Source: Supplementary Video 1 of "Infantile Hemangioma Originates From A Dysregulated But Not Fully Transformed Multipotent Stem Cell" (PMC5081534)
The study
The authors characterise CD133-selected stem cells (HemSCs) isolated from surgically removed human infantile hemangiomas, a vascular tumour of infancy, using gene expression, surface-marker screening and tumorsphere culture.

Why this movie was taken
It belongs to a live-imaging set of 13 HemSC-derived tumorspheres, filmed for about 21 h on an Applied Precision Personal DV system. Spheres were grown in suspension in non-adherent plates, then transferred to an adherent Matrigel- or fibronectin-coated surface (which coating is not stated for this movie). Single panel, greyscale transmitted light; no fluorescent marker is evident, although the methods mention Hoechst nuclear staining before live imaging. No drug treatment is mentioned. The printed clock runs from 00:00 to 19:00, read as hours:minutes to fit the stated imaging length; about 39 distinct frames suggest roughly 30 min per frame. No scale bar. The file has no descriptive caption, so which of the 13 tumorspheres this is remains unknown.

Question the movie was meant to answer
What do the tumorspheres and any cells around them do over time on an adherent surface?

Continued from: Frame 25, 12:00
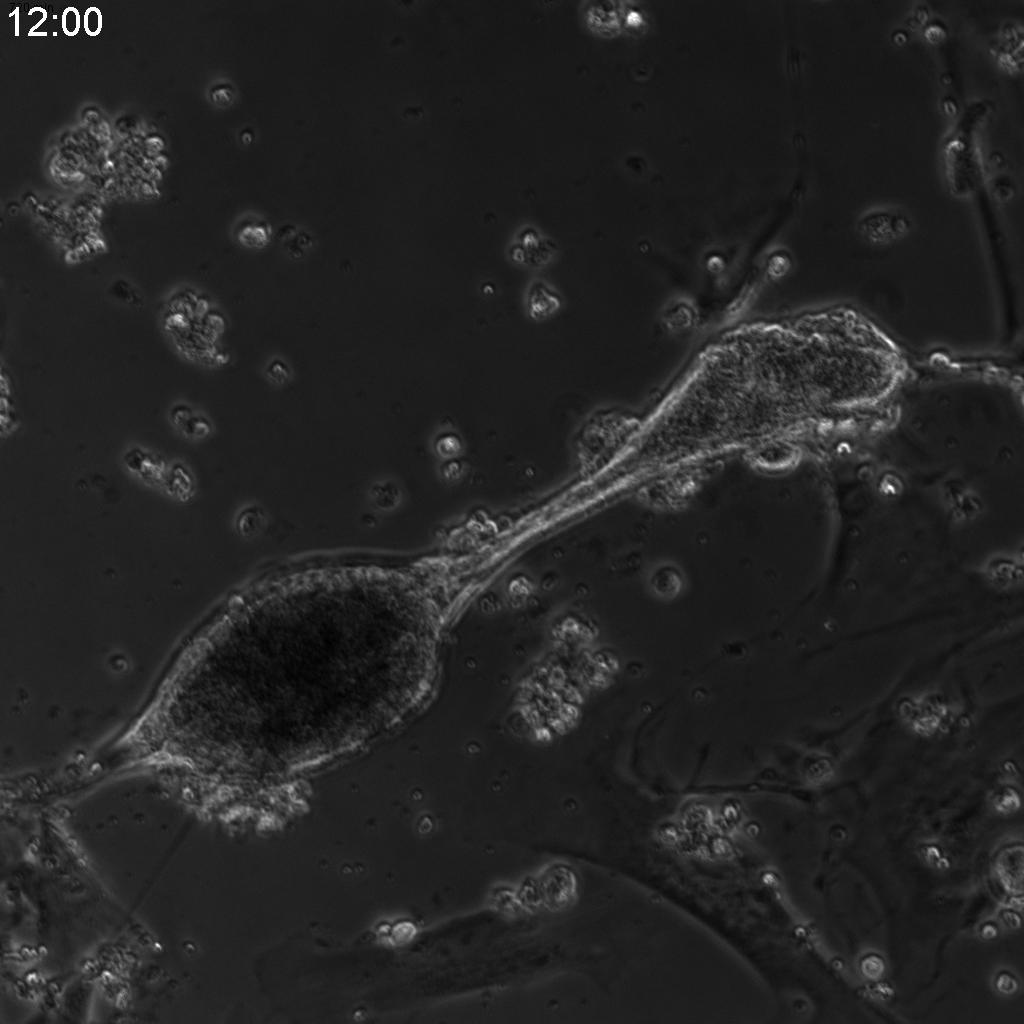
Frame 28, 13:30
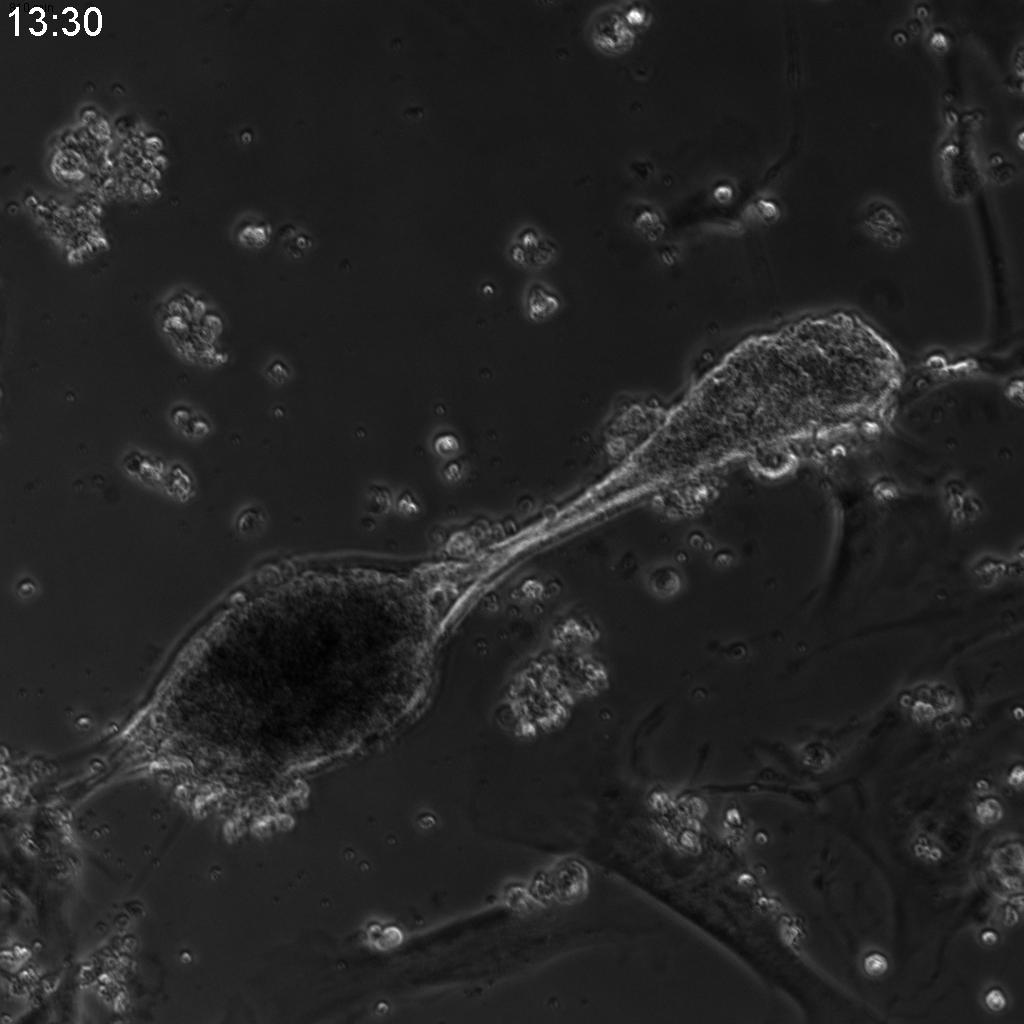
A cell separates from the smaller tumorsphere, so the lateral connection described at 12:00 was transient. Its strip still reaches the shoulder at 12:30, but by 13:00 only a tapered tip points back at the margin and a broader, flattened body lies on the substrate. By 13:30 this body has moved farther out and drawn into a compact shape, with fine threads still trailing back to the sphere's margin, much like the retraction fibres crawling cells leave behind. The three round cells around it travel outward too, consistent with cargo carried by a crawling cell. Emigration is now the likelier reading, probably by cell-cell contacts yielding to substrate traction, though a visiting substrate cell withdrawing could look the same and leave similar threads.

The smaller sphere does not recoil visibly when released, so this link probably bore little of the chain's load. Its shoulder slopes more gradually into a somewhat slimmer cable, and the adjoining mound edges a little farther onto the taper. The rounded body on the opposite flank remains attached, with no visible division. The larger sphere and the separation hold nearly steady.

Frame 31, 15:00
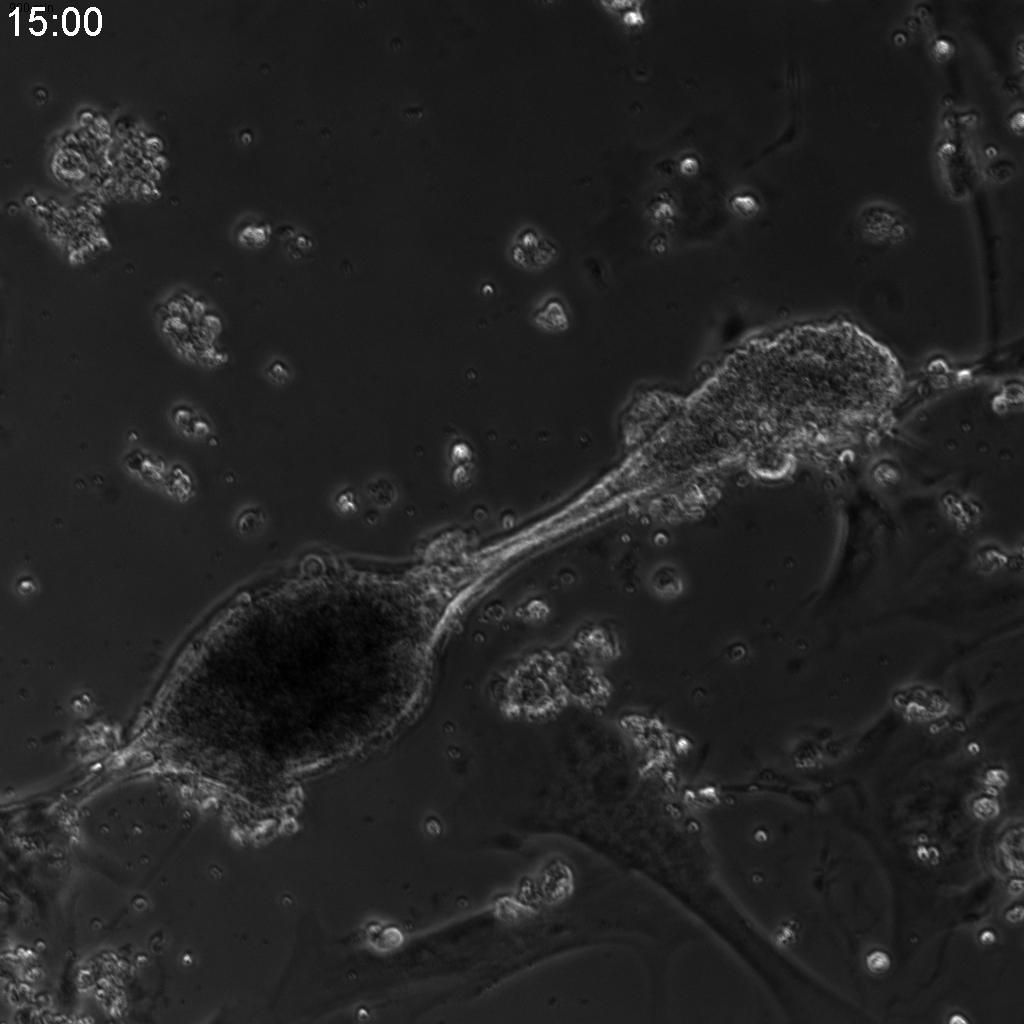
A large flattened cell on the substrate is migrating toward the space beneath the bridge. Its thin front advances until it meets the loose granular clump there, and the dark oval in its body, probably the nucleus, follows while a narrow tail trails behind. This looks like mesenchymal crawling: probably actin-driven protrusion at the front, with myosin drawing the body forward. The clump on its edge moves with the front, supporting haulage by adherent cells. The presumed emigrant flattens again by 14:00, so the compact shape at 13:30 was transient. From 14:00 a new small, flattened projection spreads from the same upper margin of the smaller sphere.

On the chain, cell cargo collects at both ends. One mound moves farther onto the smaller sphere, while rounded cells at the other junction gather toward the larger sphere. At the larger sphere's outer pole, another clump nears along the tether, which draws straighter. These opposing movements favour local traction. The larger sphere's lower clump now sits on a pointed protrusion of its flank, suggesting firmer contact but not proven incorporation. Its core has darkened since 12:00, but aggregates in the companion recordings darken too, so this is not safe evidence of compaction. The spheres show little net approach.

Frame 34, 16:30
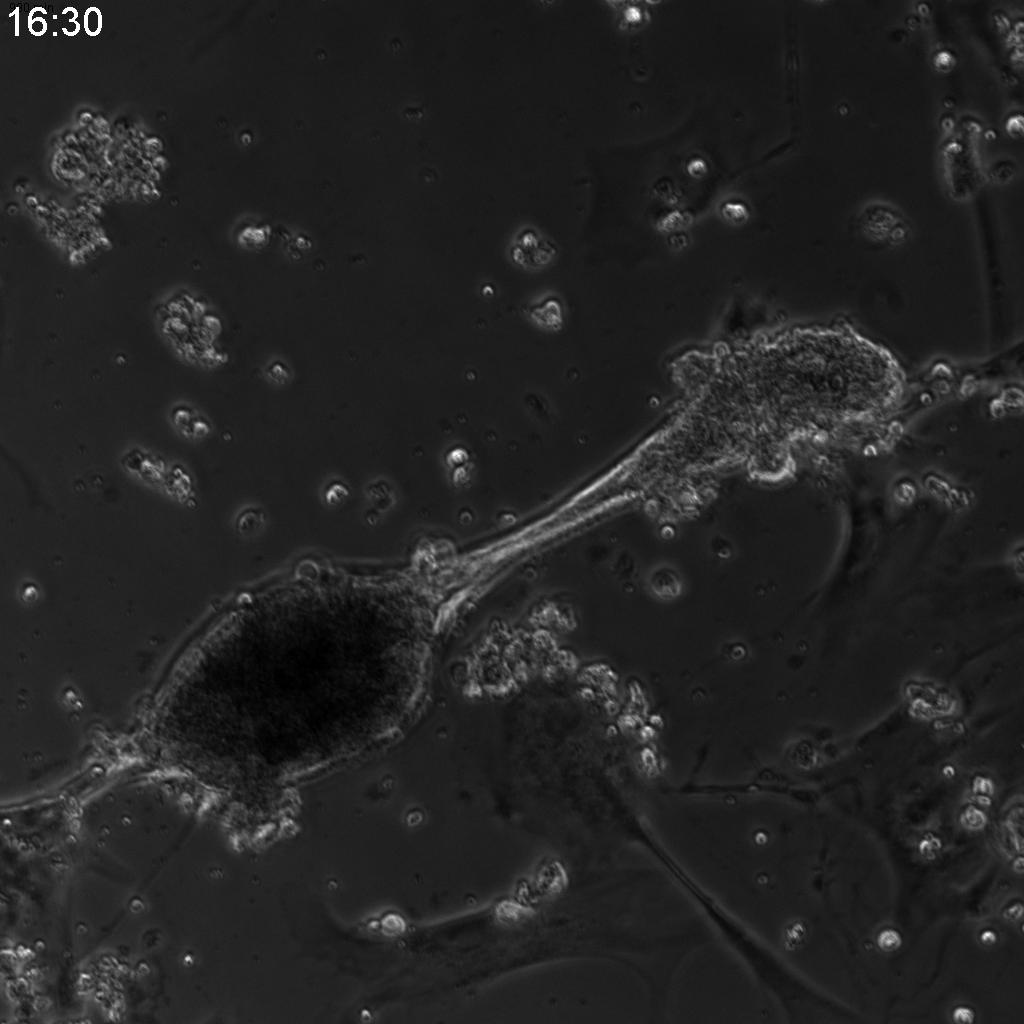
The large substrate cell keeps crawling toward the larger tumorsphere's bridge-side flank, sweeping loose cells ahead of it. Its broad front and the dark oval in its body advance together while the rear draws into a long, straight tail by 16:00. Adhesion at the tail probably lags behind protrusion at the front. The two clumps on its leading edge move with it and by 16:30 form a nearly continuous arc close to the sphere. Their shared path strengthens the case for haulage, but neither the cell nor its cargo has visibly joined the sphere.

On the smaller sphere, the mound finishes its climb from the taper onto the shoulder, where it blends with the margin. Granular tissue now fills more of the taper between two straight cable strands. Sphere cells may be advancing into the bridge, or surface fibres may be parting to expose them. Cargo at the larger sphere's bridge end and outer pole gathers closer to its body. The spheres' separation still barely changes, so traffic along the chain proceeds without pulling them together.

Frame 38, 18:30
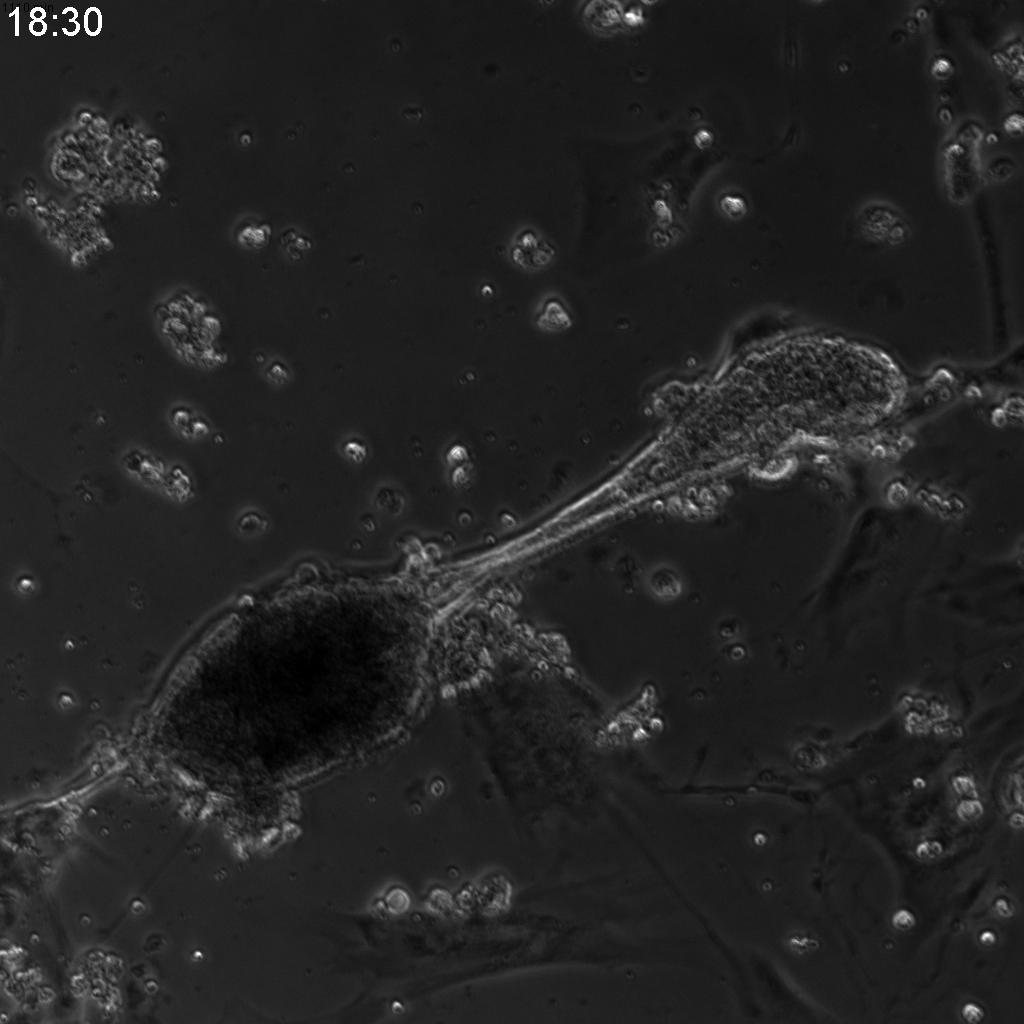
The crawling cell delivers its cargo to the larger tumorsphere, probably giving the sphere a new link to the substrate. The leading clump closes the gap to the bridge-side flank by about 17:30 and presses against the flank and cable root by 18:30, although its cells remain rounded, incorporation is unproven, and any direct grip between the crawling cell and the sphere is hidden beneath the clump. The crawling cell's body then stalls and its tail thins sharply, possibly because the sphere blocks its front and its rear is being drawn in or flattened. The last cells of the arc lag and split off, suggesting weaker grip there.

The smaller tumorsphere slims and smooths at its bridge end, exposing a straight strand along its lower taper. An arched sheet rises from its upper margin, where the flattened projection seen since 14:00 lay, probably a cell or membrane spreading between sphere and substrate. The shoulder mound slides slightly back toward the bridge, so its climb at 16:30 was not final. On another substrate cell, cargo gathers toward a round cell, continuing local hauling. The spheres still do not approach.

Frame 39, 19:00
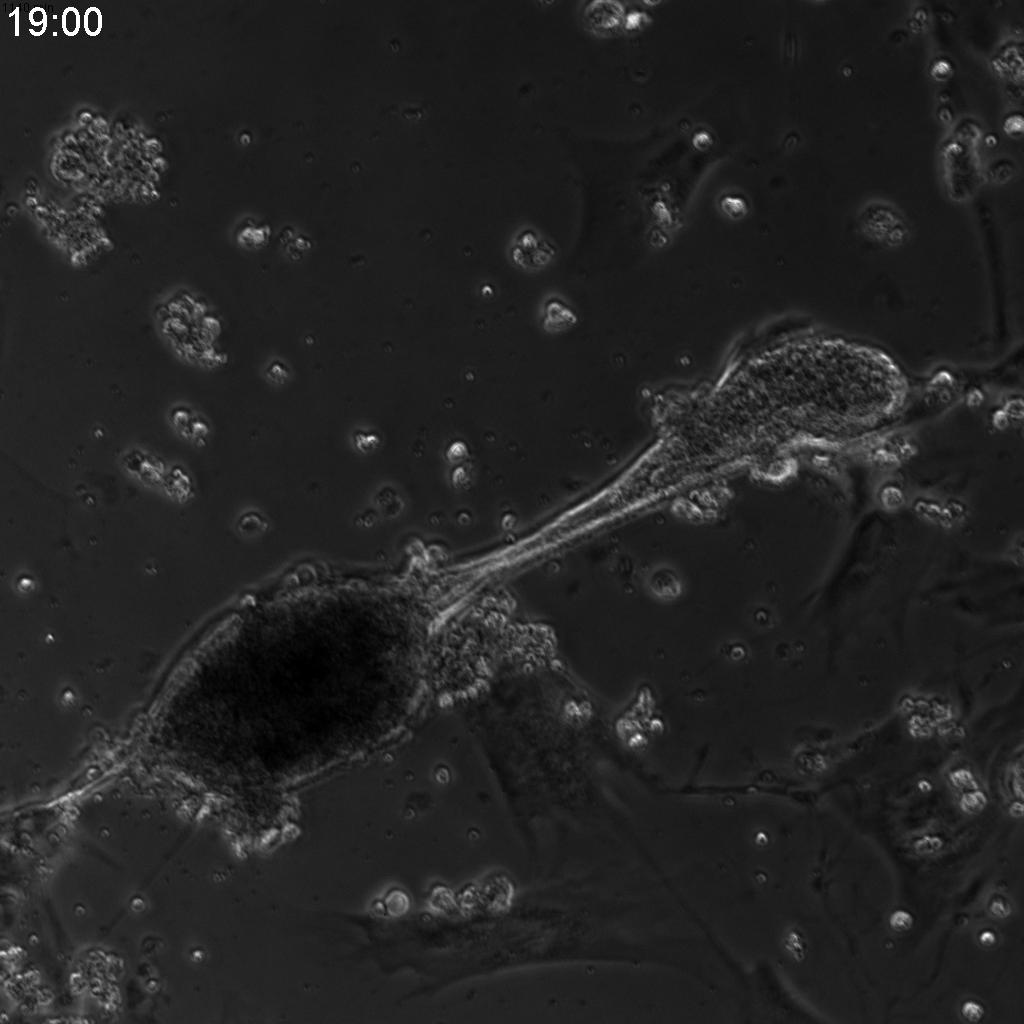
The larger tumorsphere holds the delivered clump against its bridge-side flank, and the clump compacts as its outer lobe draws in toward the main mass. Cell-cell adhesion is probably tightening it, but the cells stay rounded, so incorporation remains unproven. The crawling cell beneath stays stalled, which fits its front being obstructed. Its lagging cargo breaks up further: a small pair of rounded cells now lies on the cell's body nearer the sphere while the remainder edges the other way, so grip on this cargo is probably uneven.

On the smaller sphere, the arched sheet settles closer to the upper margin and the shoulder mound flattens, probably through added contact with the surface, though a slight focus change could contribute.

The cable stays straight and the separation unchanged. Over 19 h the spheres have neither merged nor dispersed: the chain looks like a force-balanced, anchored structure, with adherent cells moving cargo around it. Tension is still inferred, because nothing was cut or seen to recoil.

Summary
CD133-selected hemangioma stem cells stay together as two tumorspheres joined by a fibrous cellular bridge, which was already present at 00:00. The chain behaves like an anchored, force-balanced structure. Cell-cell adhesion probably holds each body together, while actomyosin contraction pulls against substrate attachments. By 03:00 the bridge has consolidated into a narrower cable and the smaller sphere has rounded up; from about 05:00 to 07:30 the larger sphere regains a bundle from its lower flank to that cable. By 09:30 the smaller sphere's far web has gathered into a strand and the larger sphere's outer fan into a cable, yet the gap barely changes.

Loose cells move around this stable chain. A mound shuttles along the bridge, toward the larger sphere by 03:00, then back from 07:00 to reach the smaller sphere's taper by about 12:00 and its shoulder by 16:30. A flattened cell spreads off the smaller sphere's margin by 09:30 and separates at 12:30–13:30, trailing fine threads, though it may have been a visitor. From about 13:30 a large substrate cell crawls toward the larger sphere, pushing or carrying clumps that reach its flank by about 17:30 and press against it at 19:00.

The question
The movie answers the question partly. Over 19 h these two tumorspheres neither merge nor disperse, and they remain connected while changing shape and remodelling their anchors (00:00, 03:00, 07:30, 09:30 and 19:00). Surrounding cells spread, crawl and move loose clumps, most clearly from 13:30 to 19:00. The larger sphere accumulates attached cells, but these stay rounded, so incorporation is not shown. Emigration has one likely example, at 09:30–13:30.

The movie does not show how the bridge formed, where the substrate cells came from, or whether the attached cells are alive. Both spheres darken after 12:00, but aggregates in the two companion recordings darken late as well, so the cause may be optical or culture-wide and compaction cannot be read from it. With one linked pair, an unstated coating and no labels or perturbation, it cannot establish typical behaviour or mechanism.

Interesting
First, clumps on the bridge or on spread cells travel, sometimes in opposite directions, while many clumps on bare substrate hold position from 03:00 to 19:00. Adherent cells could be gathering loose or dying neighbours. I am fairly confident of local hauling, but not of its purpose. Viability dyes, labelled clumps and actin or myosin inhibitors would test this.

Second, the bridge stays straight without drawing the spheres together. It could be a contractile cable balanced by outer anchors, or a stiff, matrix-rich tie. My confidence in tension is moderate. Laser cutting of the bridge or an outer strand should cause recoil if it is loaded, and blebbistatin and collagen or fibronectin staining would separate the explanations.

Third, the crawling cell stalls once its cargo reaches the larger sphere. It may be physically blocked, adhering, or attracted there by a signal; my confidence in any one is low. Tracking labelled cells around tumorspheres and inert beads, for longer, would test attraction and incorporation.

